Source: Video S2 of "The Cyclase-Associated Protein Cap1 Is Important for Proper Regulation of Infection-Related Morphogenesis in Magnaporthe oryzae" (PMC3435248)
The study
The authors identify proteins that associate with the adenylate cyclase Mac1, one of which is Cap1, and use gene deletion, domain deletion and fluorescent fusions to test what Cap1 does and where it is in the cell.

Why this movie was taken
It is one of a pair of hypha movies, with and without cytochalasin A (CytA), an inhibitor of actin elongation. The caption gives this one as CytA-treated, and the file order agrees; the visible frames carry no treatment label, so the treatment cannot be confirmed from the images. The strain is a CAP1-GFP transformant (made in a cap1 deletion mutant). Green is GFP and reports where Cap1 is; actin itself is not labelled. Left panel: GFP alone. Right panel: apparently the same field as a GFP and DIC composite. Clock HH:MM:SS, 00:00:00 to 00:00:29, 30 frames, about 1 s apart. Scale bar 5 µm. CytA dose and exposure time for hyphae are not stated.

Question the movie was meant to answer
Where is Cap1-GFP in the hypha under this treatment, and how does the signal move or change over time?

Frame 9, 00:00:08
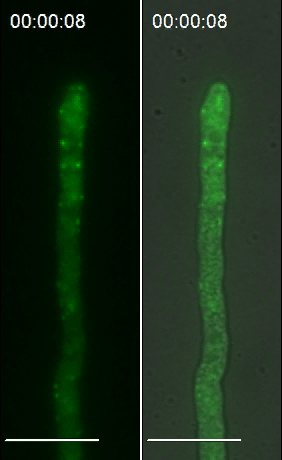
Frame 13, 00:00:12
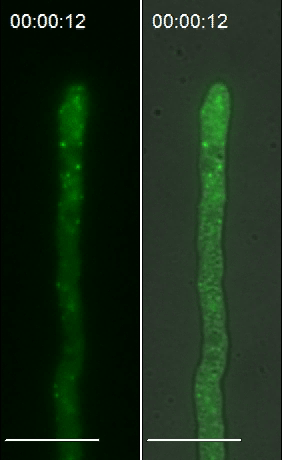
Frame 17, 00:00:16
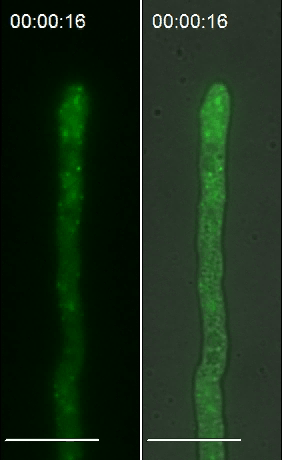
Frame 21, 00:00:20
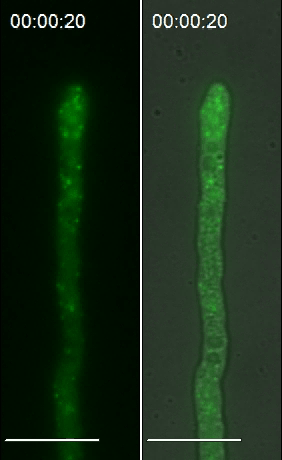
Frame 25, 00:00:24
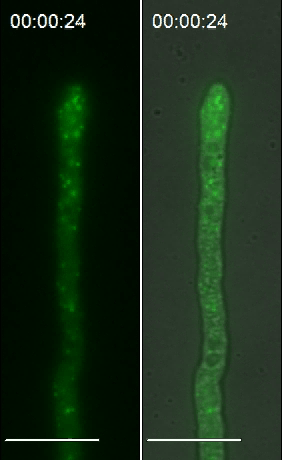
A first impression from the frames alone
Cap1 changes from a smooth apical pool with tip puncta to a granular, off-axis subapical cluster. Seen: in the first seconds the apical cytoplasm is fairly smooth and distinct puncta sit at the extreme tip. From about 8-10 s the tip puncta weaken, and a bright granular cluster builds on one flank roughly 1 µm behind the apex. It is still there at 29 s. The change begins as the two compartments slide rearward. Known: in other fungi, endocytic actin can form an apical cap in slow tips and a subapical collar in faster ones. Inference: the hypha may be partly rebuilding a collar while the tip shows no measurable advance, which would suggest that Cap1 positioning can change before growth does. The notes treat the apical pool as persistent and do not describe this internal change. The cell outline gained contrast over the same period, so a focus shift is a serious alternative.

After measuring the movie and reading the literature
Apparent Cap1 regrouping at tip fits focus drift
In one drug-treated fungal hypha, fluorescent Cap1 spots seem to move from the tip edge to a cluster just behind it, but the same edge-to-centre change happens in every part of the hypha measured while its outline changes contrast, so a small change of focus is the likeliest cause, though this was not proved.

No z-stack or stage record exists for this movie, so the test that would separate focus from movement cannot be run, and the best indirect test is not significant at the apex. What follows concerns one hypha.

The first reader saw something in the pixels. At the start the apex holds smooth Cap1-GFP with puncta at the tip and edges; by the end the tip puncta are weaker and a granular, off-centre group lies about 15 pixels behind. The question is whether Cap1 moved, or the plane of view did.

Several observations favour the plane of view. The change is not apical: punctate signal passes from outline to interior in 5 of 5 sections, at 3 of 3 thresholds. A collar rebuilding at the tip does not predict that. DIC contrast of the hypha rises by 34-45%, depending on region and frames, while background noise stays flat, and the shaft's halo widens. Apical GFP is not gained. The change is gradual from the first seconds, not set off by the sliding compartments. In Video S1, a top-to-bottom appressorium series, changing depth turns edge puncta around a smooth centre into an interior cluster, though mature appressoria also hold real Cap1 at the base.

Against this, much of the agreement between sections is a shared trend. Once it is removed and autocorrelation allowed for, coupling to DIC reaches p=0.03 in only 2 of 5 sections at the middle threshold, and not in the apex (p 0.17-0.27). The apical halo barely widens, dust is inconclusive and a blurring test is weak. In untreated Video S3 DIC contrast also rises but the tip signal moves the other way. Some motion is real: a left-flank punctum travels, dark compartments slide, and tip puncta briefly recover.

The paper reports CytA-induced aggregates and shows only the opening appearance, in Figure 8A; its scale bar disagrees with the movie's about twofold. The nearest result opened is Neurospora coronin, where cytochalasin A displaces patches into the apical dome. Cap-to-collar change accompanies faster growth. Neither supports a returning collar in a non-advancing, drug-treated tip.

Conclusion: appearance partly confirmed; collar reading not supported; repeats in 0 of 1 comparable movie. A focus or axial shift is the best explanation (about 75%), inferred, with a real apical contribution possible. A z-stack series with an actin-patch marker would settle it.

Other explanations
1. Real Cap1 patch or aggregate motion and turnover at the apex, on top of drift (about 50% that it contributes; about 12% as main cause). For: a left-flank punctum moves between y about 145 and 130 and dark compartments slide in frames 9-13 in GFP and DIC; tip puncta recover in frames 17-21; apical fluctuations are not significantly tied to DIC. Against: no net apical gain; same trend in the shaft.
2. Progressive CytA-driven aggregation throughout the hypha (about 10% as main cause). For: 5 of 5 sections change and the paper reports 'large cytoplasmic aggregates'. Against: it does not by itself predict the DIC rise or widening shaft halo. Dose and exposure time for hyphae unknown; not tested.
3. Partial rebuilding of an endocytic collar before growth resumes (about 2%). For: loss at the tip, gain behind it. Against: one-sided interior cluster, not a ring; no actin label; same change along the shaft; tip edge does not advance (83.7 to 85.0 px, slightly rearward or blurred); no washout.
4. Apical cytoplasm displaced by the sliding compartments (under 5%). Against: trend starts before the slide, no step at it.
5. Bleaching or display scaling (under 2%): background 12-13, core apical signal 80-86.

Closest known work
Nearest: PMC3365027 (opened), N. crassa coronin-GFP. Low cytochalasin A disorganised the collar and moved patches to the apical dome; 5 µg/ml nearly abolished patches; collar patches move to the apex when the Spitzenkörper disappears. Same drug and patch system; it shows loss of the collar, not return.
PMC3435248 (source, opened): same movie; reports aggregates, not a timed change.
PMC12387980 (opened): N. crassa fimbrin cap becomes a collar in germination, branching and injury recovery, with faster elongation and a Spitzenkörper; not a 30 s change in a drug-treated, non-advancing tip.
PMC7098657 (opened): M. oryzae fimbrin and Lifeact collar near the membrane in z-slices; latrunculin B destroys it. Other drug and protein.
Left as new: only the unproved possibility of rapid Cap1 regrouping in one treated tip.

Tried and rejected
Lateral drift and repeated frames: not the cause. Bleaching or scaling: not seen. Step at frame 8-10: a line fits the apical index better. Dust as a focus gauge: inconclusive. Blurring test: inconclusive. Parametric detrended p values: withdrawn in favour of the circular-shift null, which is not significant at the apex. Threshold sensitivity: direction holds at 3 of 3. S3 as comparison: opposite tip shift, detrended sections essentially uncoupled (median 0.05 v 0.32-0.47 in S2), DIC rise without inward shift at the tip; it neither repeats the finding nor validates DIC as a gauge. S1 depth control: same appearance, but mature appressoria also have real basal Cap1, so it shows that depth can produce the look, not that it did here.

